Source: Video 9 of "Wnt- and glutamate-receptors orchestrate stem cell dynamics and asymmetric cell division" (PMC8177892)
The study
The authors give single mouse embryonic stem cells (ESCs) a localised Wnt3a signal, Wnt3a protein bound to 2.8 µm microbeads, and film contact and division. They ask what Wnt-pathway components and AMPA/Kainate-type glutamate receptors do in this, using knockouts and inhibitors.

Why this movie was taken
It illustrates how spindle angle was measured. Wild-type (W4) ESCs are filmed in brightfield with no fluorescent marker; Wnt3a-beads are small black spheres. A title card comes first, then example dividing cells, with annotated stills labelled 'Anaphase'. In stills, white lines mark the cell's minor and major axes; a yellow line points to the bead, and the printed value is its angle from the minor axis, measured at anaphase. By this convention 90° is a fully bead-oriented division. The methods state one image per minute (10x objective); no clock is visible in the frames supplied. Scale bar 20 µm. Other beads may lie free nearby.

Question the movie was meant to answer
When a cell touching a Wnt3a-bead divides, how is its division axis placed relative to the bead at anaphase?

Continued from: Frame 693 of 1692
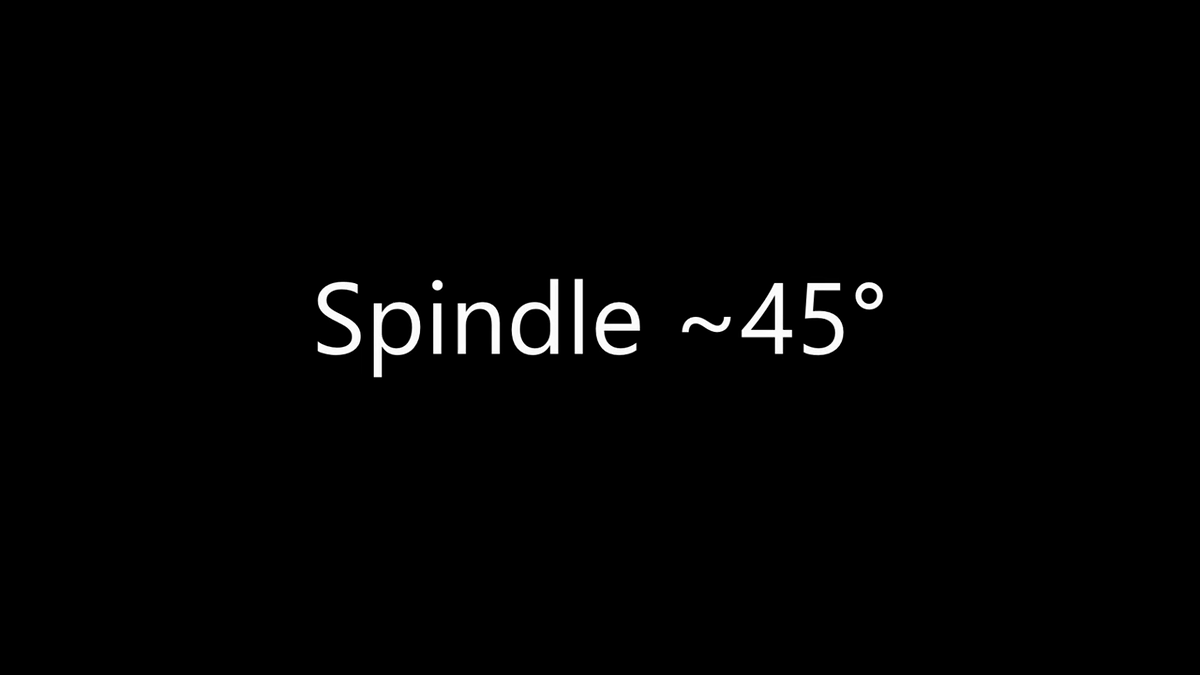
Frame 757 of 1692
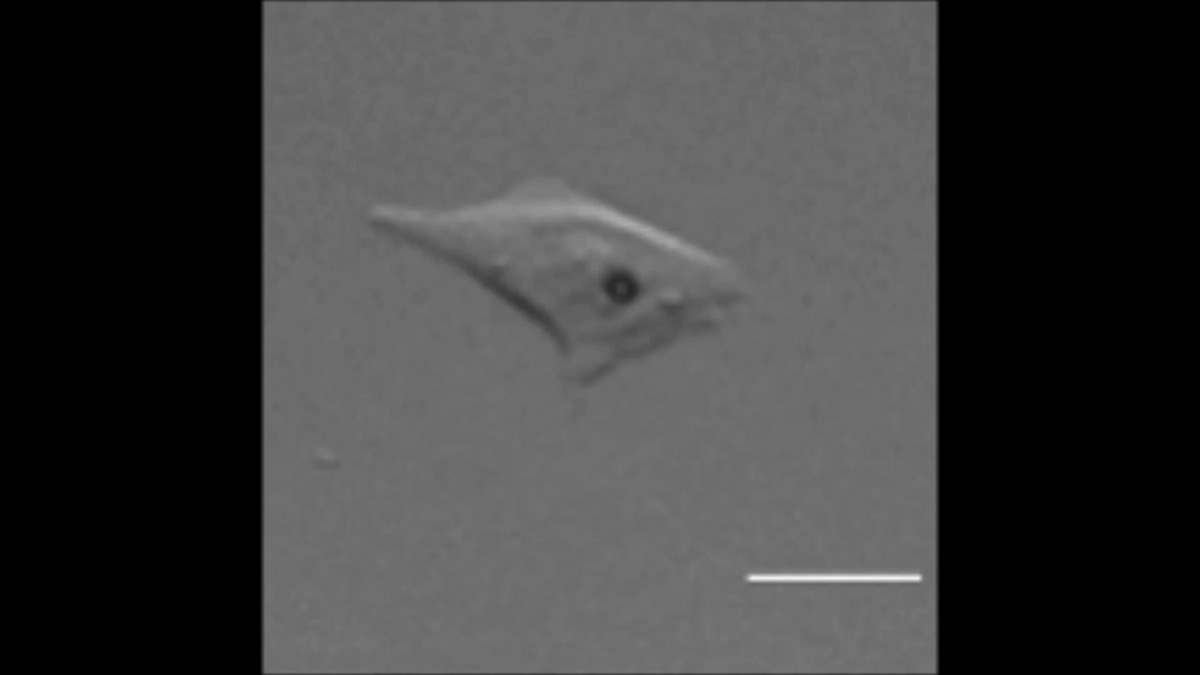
The second stem cell is still in interphase, spread and adherent, so its spindle has not yet formed. It is about 44 µm long and polarised: a narrow tail at one end probably holds it by adhesions under actomyosin tension, while the broad opposite end has a thin, folded margin that looks like Rac-driven actin ruffling. One still image cannot show whether it is migrating.

The Wnt3a-bead overlies the broad half, about two-thirds of the way from the tail to the far tip, and no other bead is in view to offer a competing source. Whether it sits on the membrane or has been taken up cannot be seen.

Unlike the first cell's bead at the start, this one lies near the cell's long axis. A spindle that followed the old shape would therefore roughly face it, so a 45° outcome would suggest that the bead shifts or the spindle turns away. The bead is only about 7 µm from the cell's centre, however, so modest movements during rounding could change that angle greatly.

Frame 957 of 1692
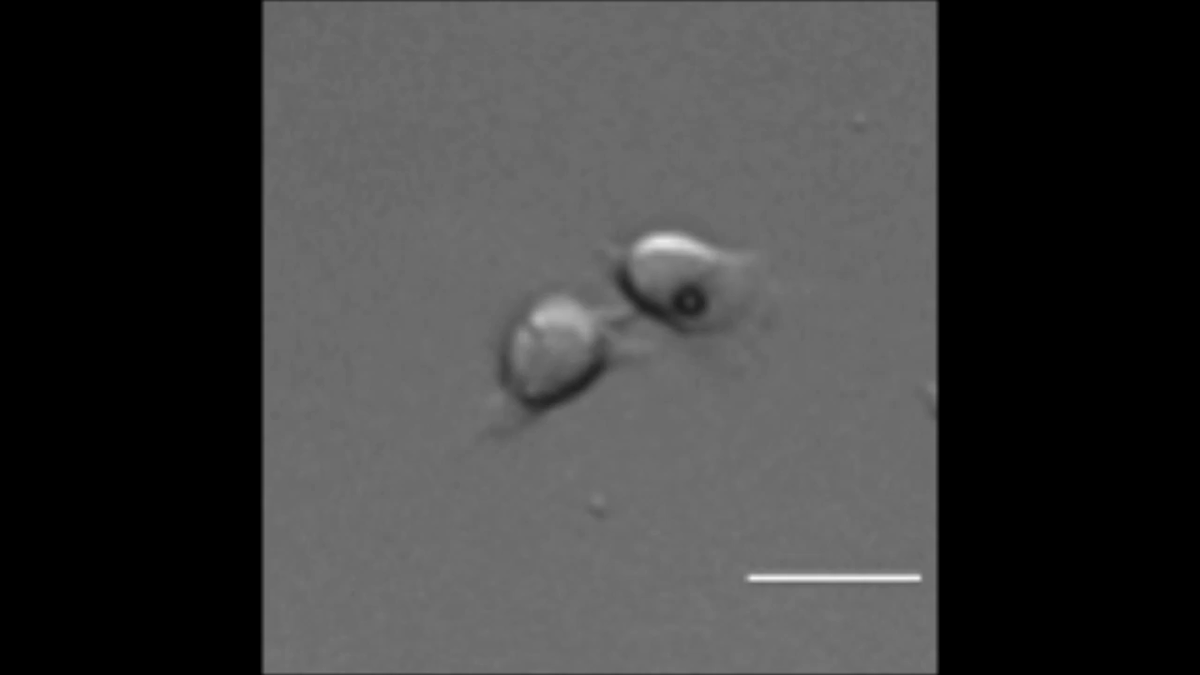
The second stem cell has divided obliquely to its Wnt3a-bead, and one daughter keeps the bead. It first withdrew its ruffled margin and became a smooth spindle shape with the bead near its centre. It then retracted into a sphere about 17 µm wide, its tail letting go last, and stayed round for about 14 minutes. The bead ended up about two-thirds of the way out toward the edge, within roughly 35° of the old long axis.

In the last few images before cleavage, a faint oblique band crosses the sphere, perhaps the metaphase plate. The two similar-sized daughters then lay along a line nearly at right angles to it, about 45° from the bead and 65° from the old long axis. If the band is the plate, the oblique axis was set minutes before the split. The bead's direction changed by only 20–30° on the sphere, with no lasting drift, so late sliding explains little here. Nor does a spindle held by the old shape, which would have faced the bead more closely. Weak guidance or an unguided spindle remain possible, as does rotation of the whole cell.

The bead sat on one daughter's flank near the furrow, so inheritance stayed one-sided. Both daughters are now respreading; the bead-side cell extends a thin outer fan, probably through Rac-driven actin, and the pair's axis has already swung.

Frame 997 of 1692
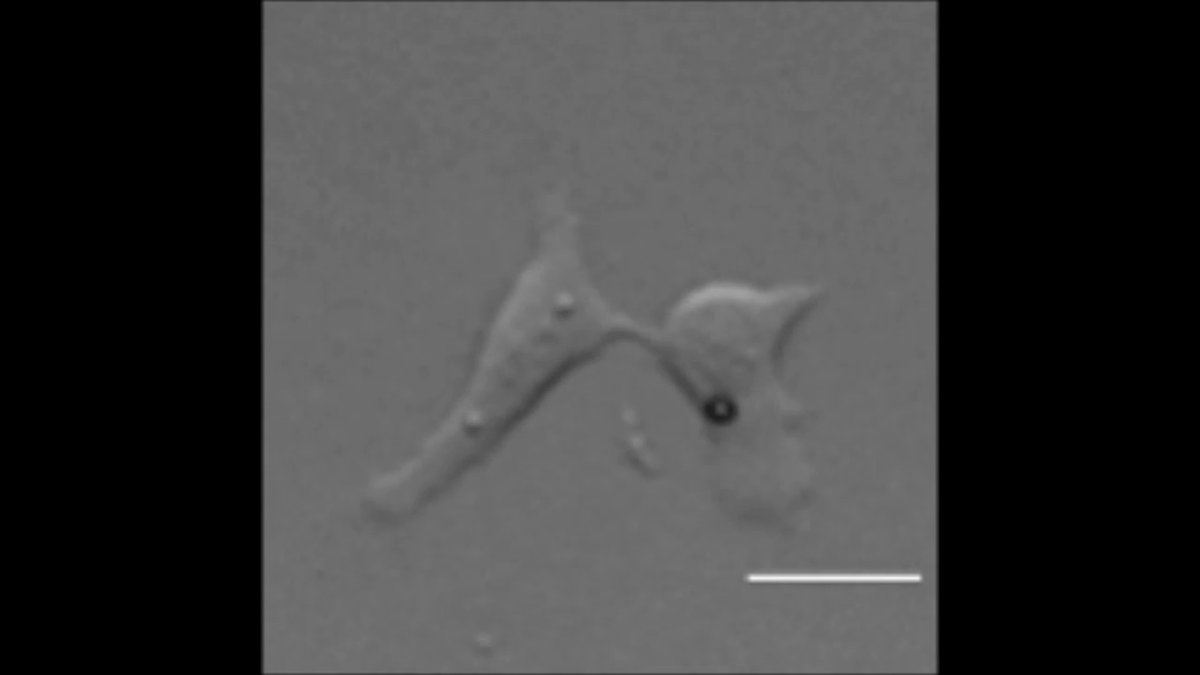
The two daughters are completing their exit from mitosis out of step: the body of the bead-free cell flattens first, sending out a long arm away from its sister and a second broad process, until it spans about 40 µm. The Wnt3a-bead daughter stays domed for longer, then flattens, making a pointed corner and a thin fan, probably Rac-driven. Its first fan had appeared no later than its sister's protrusion, so only flattening lags, and one pair cannot show whether Wnt contact causes that.

Several strands between the cells give way to broader contact, then a single narrow link as they pull apart and the bead-side body draws back. This may contain the midbody bridge or only an adhesive tether, so abscission remains undecided.

The bead stays with its daughter but travels about 13 µm, from beside the cell body to the base of the new fan. Rearward actin flow from that fan would carry it the other way, so advancing cytoplasm or membrane probably took it along. As in the first pair, its position after division is a poor record of the anaphase angle.

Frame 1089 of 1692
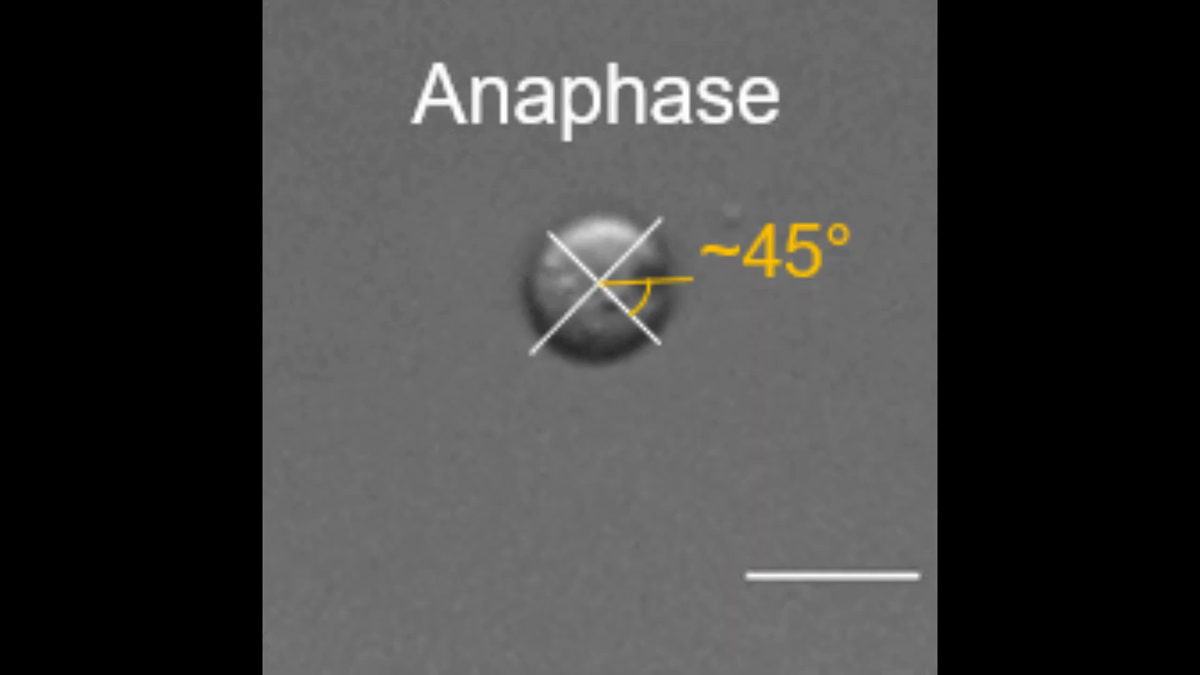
The movie returns to the second stem cell just before it split, frozen at the authors' anaphase, so no new behaviour unfolds. The cell places its Wnt3a-bead about halfway between the drawn major and minor axes, giving the printed ~45°. One spindle pole should therefore point obliquely past the bead, and the furrow should pass to its side, leaving the bead in one polar half.

The cell remains almost circular, about 17 µm across, with no furrow, so its outline alone cannot confirm the axis. The images around this moment do: this is the last round image before the cell elongated about a minute later, within about 5° of the drawn axis, and the faint band seen shortly before lay nearly across it. The oblique axis was therefore probably already set by this stage.

The blurred bead lies about 0.7 of the way to the edge. If it sits on the surface of a roughly spherical cell, it is out of plane; with a flat spindle, the true angle from the division plane would be nearer 30°. Alignment in projection can thus overstate how closely a spindle faces its Wnt source.

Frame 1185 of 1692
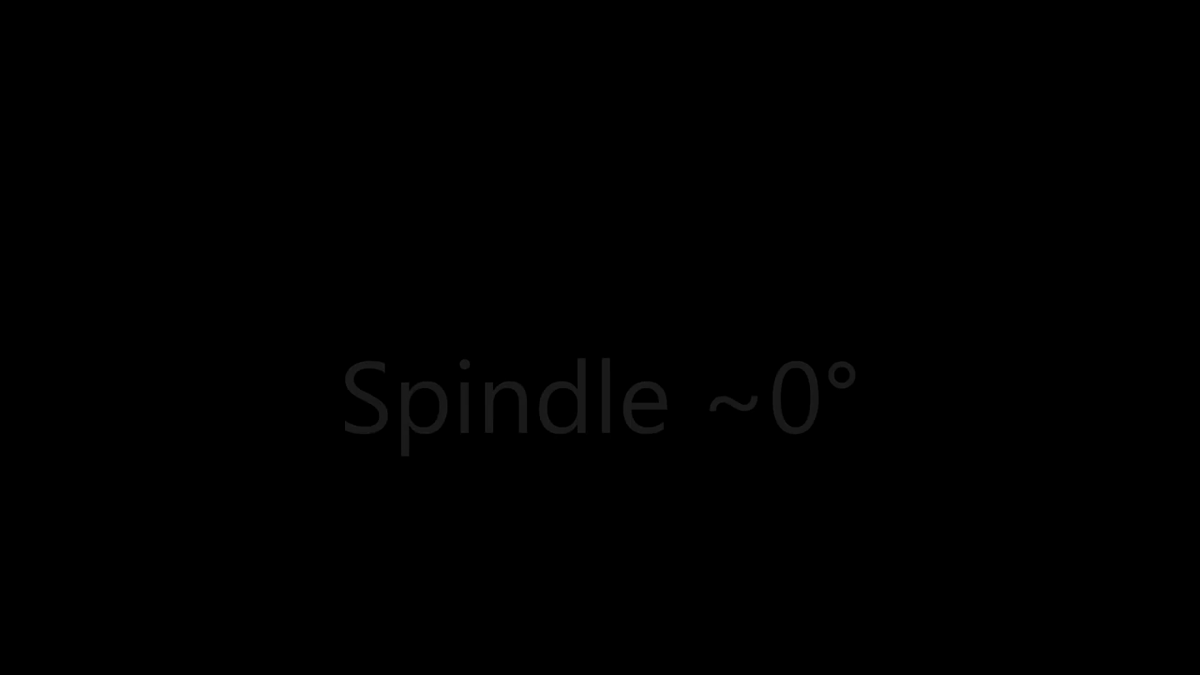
No dividing stem cell is in view now: the oblique example stayed frozen at its scored anaphase, and a new card announces a division at about 0°. By the movie's convention, the Wnt3a-bead will then lie on the minor axis, level with the future furrow and equally far from both spindle poles. Neither daughter is favoured in advance, so which one keeps the bead may depend on small asymmetries or on how the furrow closes.

If the bead recruits cortical pulling, this cell presumably escaped it, or other cues overrode it. Another route to watch for is bead movement: in other dividing cells, Rho-driven actomyosin flow carries surface particles toward the equator at and after anaphase onset, so a bead could reach the furrow without the spindle turning. Projection matters less here, because with a flat spindle a bead over the minor axis lies in the division plane at any height.

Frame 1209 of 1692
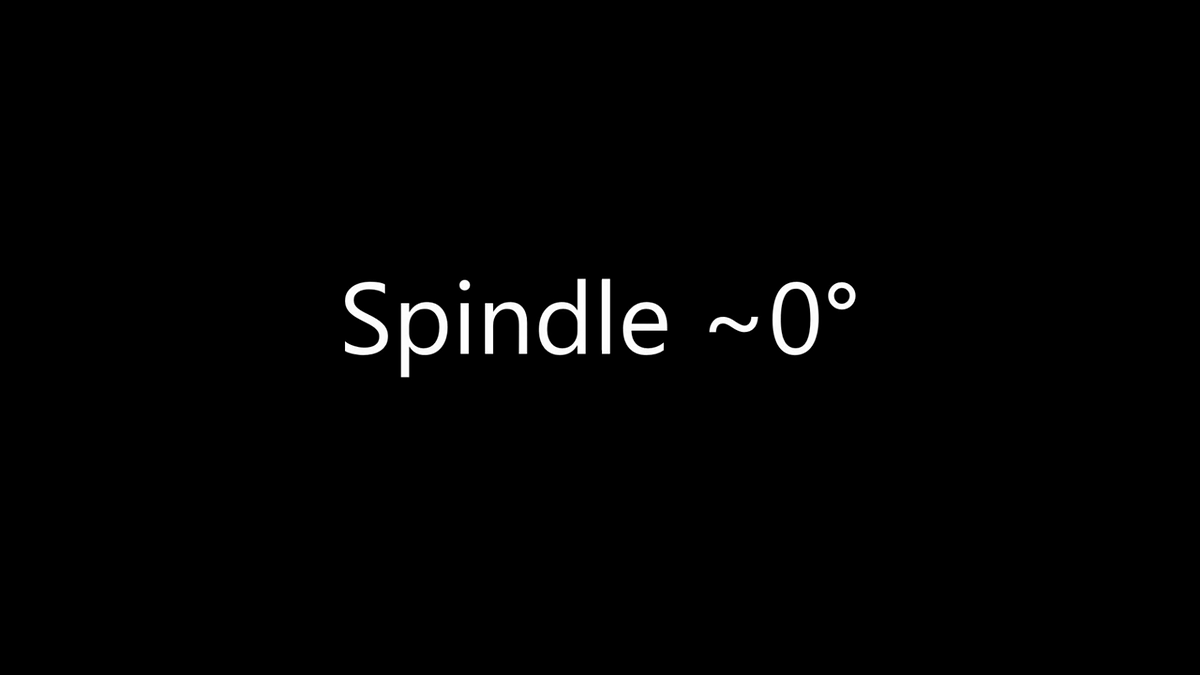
No embryonic stem cell is in view yet; the card announcing a division at about 0° has only become fully legible, so bead contact and the route to that angle remain unseen.

A spindle side-on to the Wnt3a-bead would be informative about force. If the bead strengthened cortical pulling, both poles would be drawn about equally and the turning forces would cancel, but the balance would be unstable: a small rocking movement should tip one pole toward the bead. A cell that holds 0° through metaphase would therefore suggest weak pulling there. In human cultured cells, Ran-GTP around the chromosomes also clears LGN and NuMA from nearby cortex, so a bead beside the metaphase plate might be poorly placed to recruit dynein. Early bead position, especially at rounding, will be worth following.

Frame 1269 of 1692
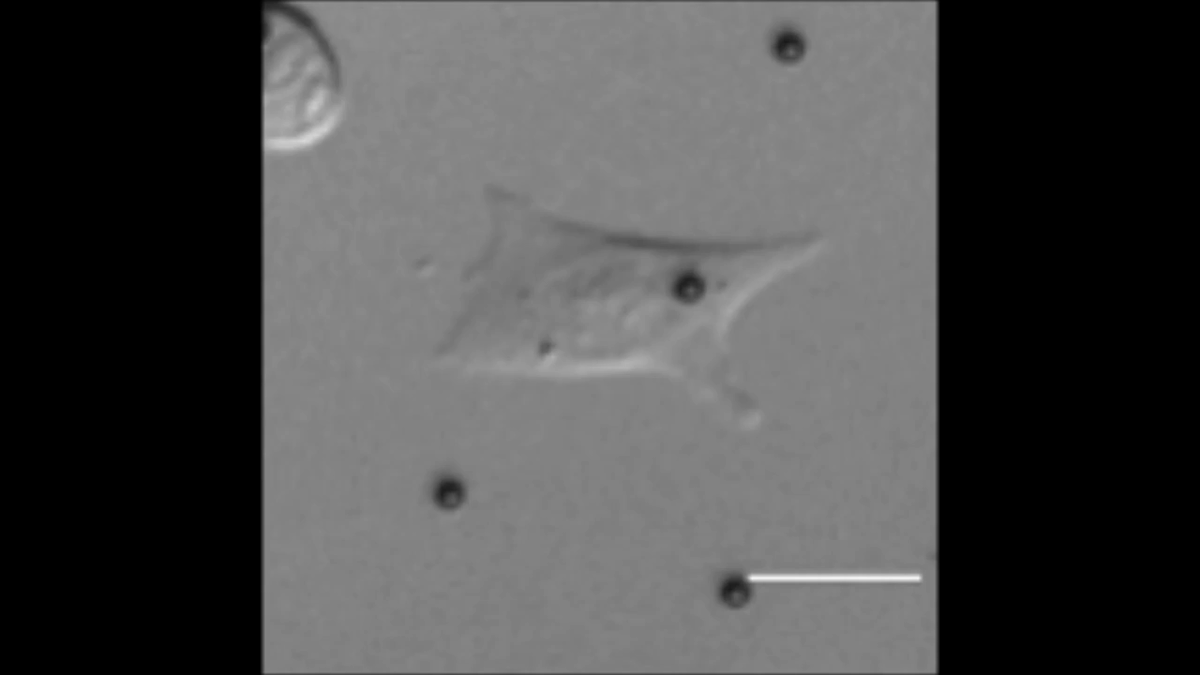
The third stem cell is still in interphase, spread about 47 µm and probably held by adhesions at several drawn-out corners. Its inwardly curved edges suggest actomyosin tension between those sites. A textured oval in the cell body is probably the nucleus, so no spindle should have formed yet. One lower process is thin with a blunt, swollen tip, which may be retracting or probing; a single image cannot say.

The Wnt3a-bead overlies the cell about 10 µm from the nuclear centre, toward the most pointed end and close to the long axis. A spindle following this shape would therefore roughly face it, so a 0° outcome would require the spindle to turn, the bead to shift, or both during rounding. Retraction fibres from corners pointing in different directions could probably supply competing cues.

The three other beads lie clear of the cell, as does a rounded neighbour, so none offers a visible competing contact.

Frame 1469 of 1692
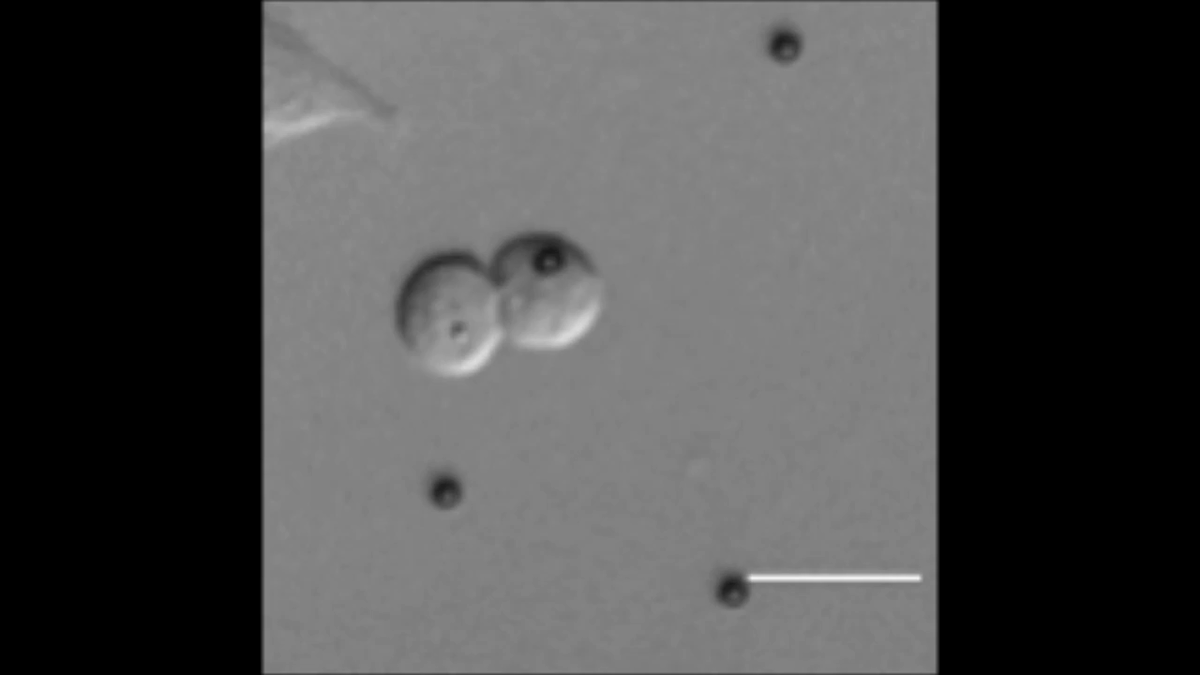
The third stem cell has divided roughly side-on to its Wnt3a-bead, yet one daughter still gets the bead. While the cell was spread, the bead drifted from near the long axis to one long flank. The corners then withdrew, the most pointed tail last, leaving a sphere about 17 µm wide as adhesions were released and cortical tension probably rose.

Over about 16 minutes on the sphere, the bead moved about 35° further, away from the old tail, while a small granule shifted about 20° in the opposite sense. Whole-cell rotation in the image plane would carry both the same way, so local cortical movement fits better.

When the cell elongated, the bead lay only about 2 µm from its mid-plane, beside the forming furrow. It then slid onto one daughter within about two images and now sits about 6 µm from the furrow, with the granule in the other daughter. Passive stretching of the cell would account for only part of that shift.

The two similar-sized daughters lie within about 15° of the interphase long axis, so adhesion memory could have set this spindle and overridden any Wnt pull: the bead left that axis, and the spindle need not have turned.

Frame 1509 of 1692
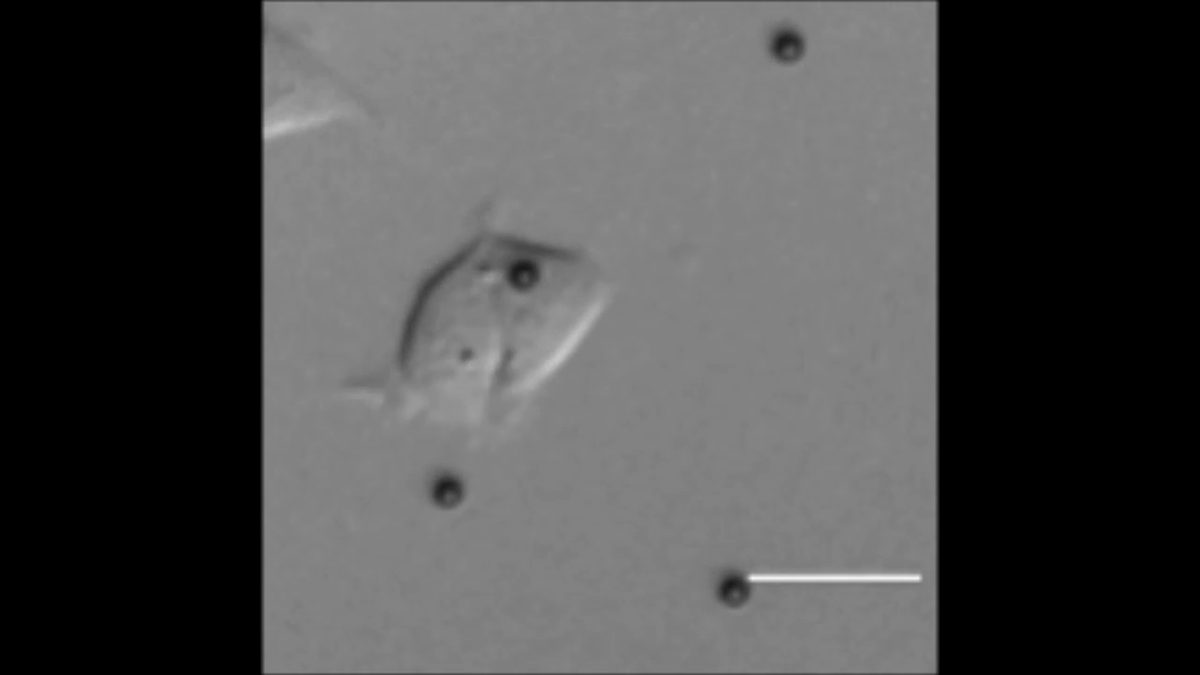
The two daughters leave mitosis out of step and settle side by side. The bead-free daughter starts first, lengthening across the old division axis and putting thin protrusions out at both ends, while the Wnt3a-bead daughter stays round. That sister then flattens abruptly late in the interval, drawing out an angular outer corner. In the second pair only body flattening lagged on the bead side, not the first protrusion, and no lag was clear in the first pair, so Wnt contact is an unproven explanation; uneven adhesion could do the same.

Unlike the earlier pairs, these sisters do not pull apart: their narrow contact widens into a long shared boundary, probably through E-cadherin, which joins ESCs in other work. Abscission cannot be judged beneath it.

As its daughter flattens, the bead moves about 3–4 µm toward the sister and ends beside the boundary, apparently still on the original daughter's side. So close to the junction, its Wnt might reach both cells, though nothing here reports signalling.

